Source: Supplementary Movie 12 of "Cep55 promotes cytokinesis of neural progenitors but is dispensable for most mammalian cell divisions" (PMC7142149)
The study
The authors test whether Cep55 and the ESCRT-III proteins, which are linked to the final separation of daughter cells (abscission) in cultured cell lines, are needed for division in mice and in primary mouse cells. They use knockout mice, RNA interference and live imaging.

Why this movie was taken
Some ESCRT-III subunits may substitute for each other, so two were targeted together. The cells are primary tail tip fibroblasts from Chmp4C-knockout mice, treated with pooled siRNAs against Chmp4B. Mice have no Chmp4A gene. It is a single phase contrast panel in grey, with no fluorescent marker. White arrows were added by the authors: the first marks the cell to follow, the second the intercellular bridge, the thin link between daughter cells. The printed clock runs from -10 to 75 min over 18 frames, about 5 min apart; what time zero refers to is not stated. Scale bar 20 µm.

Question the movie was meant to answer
How does a fibroblast with both Chmp4B and Chmp4C targeted behave during division, and what becomes of the link between its daughter cells?

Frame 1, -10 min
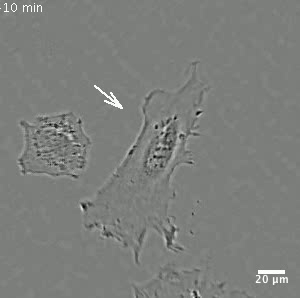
The arrowed cell is a primary tail tip fibroblast that is still flat and firmly spread, so it has not visibly entered division. It stretches roughly 150 µm, with broad thin lamellae and pointed tips that are probably held by adhesions. The thin spikes along its flank and ragged lower margin may be retraction fibres, left where the edge has pulled back. Dark granules fill an elongated central zone, probably the nucleus and the organelles crowded around it. Phase contrast alone cannot say whether its chromatin has begun to condense.

Normally such a cell rounds up, segregates its chromosomes on a spindle, and pinches its middle with an actomyosin ring. The daughters then stay joined by a microtubule-filled bridge. In cultured cell lines, Cep55 at the midbody helps recruit ESCRT-III, whose CHMP4 subunits polymerise into filaments that constrict and cut the membrane, while CHMP4C also helps time the cut.

Here Chmp4C is absent genetically, Chmp4B is targeted by siRNA, and mice have no Chmp4A to compensate, so the test falls on that last step. How much Chmp4B protein remains in this cell cannot be seen. Furrowing, which does not need ESCRT-III in cell lines, should serve as an internal comparison for the fate of the bridge.

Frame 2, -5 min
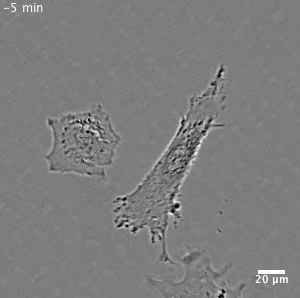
The arrowed fibroblast is drawing in its flanks and thickening, probably the start of mitotic rounding. Its upper lamella has narrowed from nearly 50 µm to about 25 µm in 5 min, and bright rims now line its sides, which in phase contrast means the body is getting taller. Its upper tip, the lower corner nearer the polygonal neighbour and a thin lower tail have stayed roughly in place relative to fixed debris (the whole field shifted), so these sites probably still hold. The other lower corner has already let go and come in by about 25-30 µm, together with the flanks. Beaded, frayed margins fit membrane left behind as the edge retreats.

In other cells, Cdk1 activity at mitotic entry drives loss of focal adhesions (PMC9106588), while Ect2 and RhoA raise cortical myosin tension (PMC3763371); the same is likely here. Retraction during migration could look similar, but both flanks came in together and the neighbour stayed flat. Granules are spread further along the cell and the central zone is less sharply bounded, though nuclear envelope breakdown cannot be judged. ESCRT-III's role in abscission is not yet tested.

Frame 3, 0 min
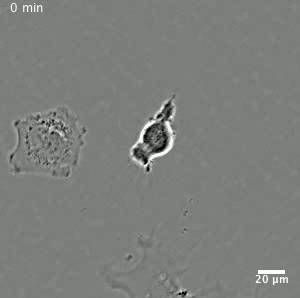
The fibroblast has now rounded up, almost certainly for mitosis, letting go of most of its attachments within 5 min. It has shortened from about 150 to 60 µm, and most of its volume sits in a thick body roughly 22 µm wide with a bright halo where the nucleus-rich zone was. Both anchored ends gave way unequally: relative to fixed debris, the lower end came in by more than 60 µm and the upper tip by about 25 µm. Faint specks near the former lower corner may be membrane torn off at old adhesions.

Rising cortical tension and osmotic pressure drive rounding in other cells, and probably do here. The lobes at each end are best read as processes still being reeled in; the lower constriction is unlikely to be a furrow, as the cell was spread 5 min ago. No metaphase plate is resolved. Apoptotic rounding is not excluded, though the flat neighbour argues against general detachment. Time zero may mark rounding.

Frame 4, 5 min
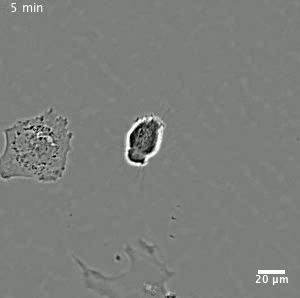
The fibroblast has nearly finished rounding, taking its remaining processes back into one compact body: it has shortened from about 60 to 37 µm while staying roughly 22 µm wide. Allowing for another shift of the field, the upper process came in by about 10-15 µm and is now only a ragged, knobbly edge, probably small blebs or folds of surplus membrane. The lower lobe persists but is broadly joined to the body and its notch is shallower, which supports reading it as retracting cytoplasm and not a daughter cell.

Faint threads radiate beyond both ends, fitting retraction fibres that still tether the cell to its old footprint. In other cells such fibres help orient the spindle and guide respreading; here they lie roughly along the former long axis. Spindle assembly is probably under way, but the mottled interior shows no resolvable metaphase plate. With no furrow or bridge yet, the loss of CHMP4 remains untested.

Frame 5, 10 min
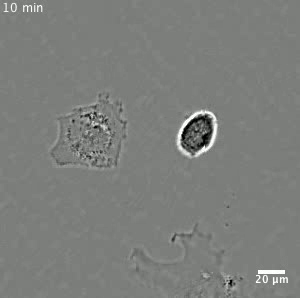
The fibroblast has completed rounding: the lower lobe has merged into the main body, leaving one smooth oval about 33 µm long, slightly shorter than before. This settles that the lobe was leftover cytoplasm and not a daughter, and that its notch was not a furrow. Relative to fixed debris, the lower end stayed almost in place while the notch filled in, with only a small dent left on one flank; the upper end drew in by about 5 µm and lost its knobbly fringe. A uniformly tense cortex, probably raised by RhoA-driven actomyosin, would smooth the surface this way.

The retraction fibres are now barely visible, but the cell has not drifted, so some attachment probably persists. The granular interior still shows no resolvable plate; prometaphase or metaphase is likely but unproven. The smooth outline, without vigorous blebbing, makes apoptosis less likely. Entry into mitosis looks normal despite the targeting of both CHMP4 subunits, though cytokinesis has not started.

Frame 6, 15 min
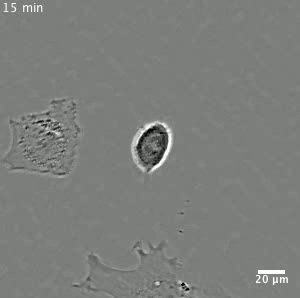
The fibroblast is still rounded and most likely in mitosis before cytokinesis: it remains one undivided body with no furrow or bridge. Its outline has changed modestly. The flank dent has gone, and the body has lengthened by roughly 5 µm into a lemon shape, tapering to a point at its lower end. Relative to fixed debris, that end moved outward while the upper end came in by a few µm, so the cell has shifted slightly along its old long axis. The point is probably cortex pulled out by remaining retraction fibres. Anaphase elongation is possible, but one pointed end is weak evidence for it.

Inside, a paler central zone sits within a darker rim of cytoplasm. This could be a spindle region that has excluded organelles, as in other mitotic cells, but the debris and the neighbour's granules are smeared here, so neither chromosomes nor spindle can be identified. Abscission remains untested.

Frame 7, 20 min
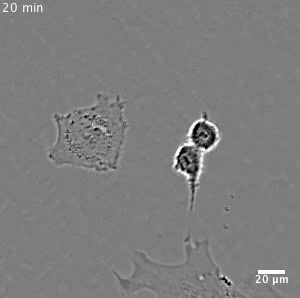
The fibroblast has divided its body in two: a cleavage furrow has cut in deeply within 5 min, leaving two similar daughters, each roughly 20 µm across, still pressed together. In other cells, anaphase spindle signals activate RhoA at the equator, and an actomyosin ring closes the furrow; this probably happened here, with anaphase falling between the frames or already starting at 15 min. That makes the earlier lemon-shaped lengthening more plausibly anaphase. The CHMP4-targeted cell can therefore furrow, as expected if ESCRT-III acts later.

The daughters lie along the mother's old long axis, fitting spindle guidance by retraction fibres. The lower daughter extends a tapered process roughly 30 µm beyond the mother's pointed tip, probably respreading along such a fibre, while the upper daughter has only a short stub. Knobs on the lower daughter's flank are probably blebs. Dark central patches could be chromatin, but are unproven. The halos obscure the neck, so no bridge is resolved and abscission remains untested.

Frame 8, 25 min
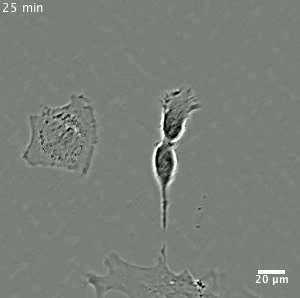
Both daughters are leaving mitosis and respreading away from each other, at different rates and in different forms. Allowing for the field shift, the upper daughter has opened from a ball into a ragged, thin fan about 28 µm wide, its front advancing roughly 20 µm. Such a front in other cells is built by Rac- and Arp2/3-driven actin assembly as Cdk1 activity falls and adhesions re-form; that is likely here. The lower daughter has become a spindle about 14 µm wide, lost its flank knobs, which supports transient blebbing, and lengthened its process by about 14 µm, probably along an old retraction fibre.

Between them a short, narrow neck with small knobs beside it is now visible. It is probably the late furrow or a young intercellular bridge, but no midbody can be identified. Opposite-end traction should soon stretch it. The daughters still appear joined, which is expected this early, so abscission remains untested.

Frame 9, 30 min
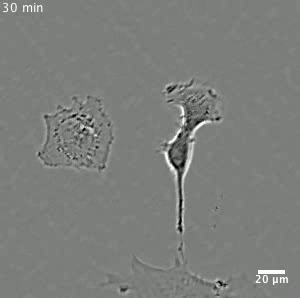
The daughters remain coupled as they respread. The upper daughter has flattened its fan from about 28 to 43 µm wide and lost most of its halo, probably through continued Rac- and Arp2/3-driven actin assembly and new adhesions. Relative to fixed debris, the neck and the lower daughter's body have moved about 10 µm toward that fan, while the tip of the lower process advanced only 2-3 µm. That process therefore lengthened to about 45 µm mainly because its body moved, perhaps towed by the upper daughter through the neck. A thread now spans the gap to the neighbour below.

The knobs once beside the neck stayed nearly in place and now flank the lower daughter's shoulder, so they are probably attached protrusions, not midbody remnants. The neck has not thinned into a long bridge; it looks broad and poorly bounded, through daughter overlap, thickening or partial furrow relaxation. Abscission remains untested.

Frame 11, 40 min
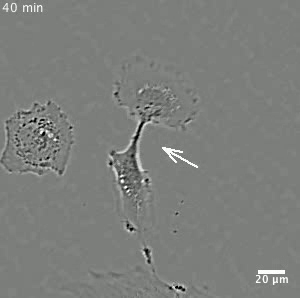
The daughters have drawn their broad connection out into a true intercellular bridge, the structure now arrowed. It is about 20 µm long and roughly 2 µm wide along its narrow stretch, and most of the thinning came in the last 5 min. Relative to fixed debris, the lower daughter's body moved about 15 µm away while the upper daughter's granular centre stayed nearly in place, so the lower cell's own traction probably stretched the link. This argues against furrow relaxation at 30 min and shows that any towing by the upper daughter was brief.

Both cells are re-adhering: the upper has opened into a flat disc about 60 µm across with a distinct granular centre, and the lower has replaced its thick process with a thin lamella. The bridge probably holds bundled spindle-midzone microtubules, though no midbody is resolved. It remains continuous 20 min after furrowing was first seen, too early to call abscission delayed, since cell lines often take an hour or more.

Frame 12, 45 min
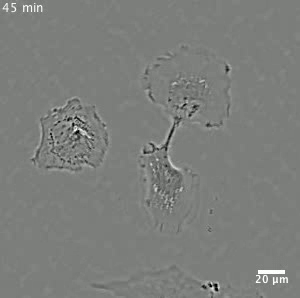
The daughters have narrowed their bridge further, from a little over 2 µm to about 1.6 µm (close to the resolution limit), and its total darkness across the width has dropped by almost half, while they barely moved apart. Its upper root and the lower daughter's shoulder stayed nearly in place relative to fixed debris, so stretching alone does not explain the thinning. Cytoplasm has probably drained from the neck as its midzone microtubules bundled and its cortex tightened. The bridge is now a straight cord about 20 µm long, probably still under tension and visibly continuous, but fainter toward the upper daughter. No midbody is resolved.

The lower daughter has widened from about 27 to 45 µm and lost most of its halo, catching up with its sister as it flattens and probably re-forms adhesions. The beaded thread toward the neighbour below has gone, fitting release or reabsorption of the old process, as a broad lamella takes over. A small loop at its shoulder is probably a ruffle or bleb.

Thinning of the bridge is therefore not blocked by targeting CHMP4. Whether the final cut is delayed remains open, 25 min after furrowing was first seen.

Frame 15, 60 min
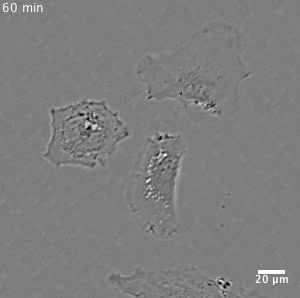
The daughters have separated about 30-35 min after furrowing was first seen. At 50 min their bridge was still traceable but faintest at its upper-daughter end, and there it parted by 55 min, leaving the lower daughter a roughly 10 µm stub aimed at its sister's tapered tip across a 7-8 µm gap. The bridge's two roots had hardly moved apart since 45 min, so it thinned and broke without visible lengthening. Both ends have since been drawn in, so a thread too thin for phase contrast is unlikely to persist.

Both daughters now polarise. The upper has advanced its front about 15 µm away from its sister, leaving its granules at the rear. The lower pulled in one flank by about 15 µm as the bridge parted and has shifted sideways behind a broad lamella.

Targeting both CHMP4 subunits therefore did not prevent separation of this cell. Residual Chmp4B or a CHMP4-independent route could have made the cut. The lower daughter's contraction could also have torn the thinned bridge; in human fibroblasts tension can rupture bridges without ESCRT (PMC5823655). In the authors' control-siRNA cell the bridge lasted 70-80 min after furrowing and bore a dark midbody-like knob that stayed on one stub; here no knob or remnant is resolved. The cut was thus not late, but one cell of each cannot show a difference.

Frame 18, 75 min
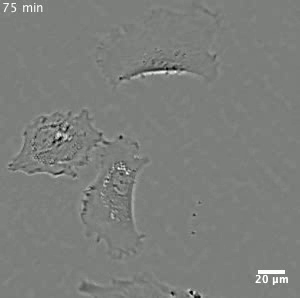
The daughters now behave as independent, migrating cells: the gap between them has widened from about 20 to 45 µm, with no thread rejoining them. The upper has become a crescent with a broad lamella and a smooth, concave rear, which retreated slowly until 65 min and then sped up, about 30 µm in all relative to debris. In other fibroblasts, Rac-driven actin assembly advances the front while RhoA-myosin contraction pulls in the rear; this is likely here. Its trailing threads at 70 min pointed away from its sister and were gone by 75 min, so they were probably retraction fibres, not bridge remnants.

The lower daughter moved about 10 µm sideways and met the largely stationary polygonal neighbour. Dark spots in its cleared centre may be nucleoli of a re-forming nucleus.

This migration followed separation, so it did not sever the bridge, though earlier traction may have. With residual Chmp4B unmeasured, this one cell shows that targeting both subunits did not prevent completed division, not that CHMP4 is dispensable.

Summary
A dividing fibroblast loosens its grip on the substrate, rounds up, splits its contents, then re-adheres while its daughters remain joined until a final cut. Here the Chmp4C-knockout, Chmp4B-siRNA cell began flat and about 150 µm long (-10 min), drew in its flanks (-5 min), and was one smooth oval by 10 min. Cortical actomyosin tension probably drove this. Chromosomes were never resolved, but by 20 min a furrow had formed two similar daughters along the mother's old long axis. From 25 min both respread, the upper as a fan and the lower as a spindle. They drew their connection into a bridge about 20 µm long and 2 µm wide by 40 min, and it narrowed to about 1.6 µm by 45 min with little further separation. The bridge parted near the upper daughter between 50 and 55 min, and the stubs were drawn in by 60 min. By 75 min the daughters were about 45 µm apart, the upper one crescent-shaped and migrating.

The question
This fibroblast rounded, furrowed, formed a bridge and separated, so targeting both CHMP4 subunits did not block its division. The movie answers clearly what this cell did: frames at 20 min (furrow), 40-45 min (bridge), 50-55 min (parting) and 60-75 min (retracted ends, widening gap) show it. The daughters did not fuse back into one cell or stay tethered by any visible link. Separation came 30-35 min after furrowing was first seen. The authors' control-siRNA cell (Movie 11) took 70-80 min and their wild-type cell (Movie 4) about 40-50 min, so this cut was not late. Both of those bridges grew to roughly 45 µm or more and carried a dark, midbody-like knob that stayed on one daughter; this bridge stayed near 20 µm and showed none. That could mean a different way of parting, but it is one cell of each. Another cell with the same treatment (Movie 13) furrowed, narrowed its link, then ran its daughters back together, so the outcome here is not the only one. Whether CHMP4 is needed is therefore answered only partly: remaining Chmp4B is unmeasured, and traction could have torn the bridge, as tension can in human fibroblasts (PMC5823655).

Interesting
First, the sisters respread differently: at 40 min the upper was a broad disc, while the lower was still narrow. The lower daughter's process ran along the mother's old axis, so inherited retraction fibres may set daughter shape. The difference is clear; the cause is a guess. Micropatterned substrates, or laser-cutting the fibres on one side, would test it.

Second, the bridge narrowed between 40 and 45 min, losing almost half its darkness, and parted by 55 min while its roots barely moved apart. This suggests cytoplasmic drainage or cortical tightening besides pulling, although the lower daughter contracted one flank by about 15 µm as the bridge parted. I am moderately sure of the thinning, given the resolution, and less sure of the mechanism. Labelled tubulin, membrane and myosin, with acute myosin inhibition after furrowing, would help.

Third, the upper daughter's former bridge side became its migrating rear. The bridge site may bias polarity, or its earlier fan may simply have persisted. The lower daughter moved sideways, so confidence is low. Tracking Golgi and centrosome position in many sister pairs, and cutting bridges early by laser, would separate these.

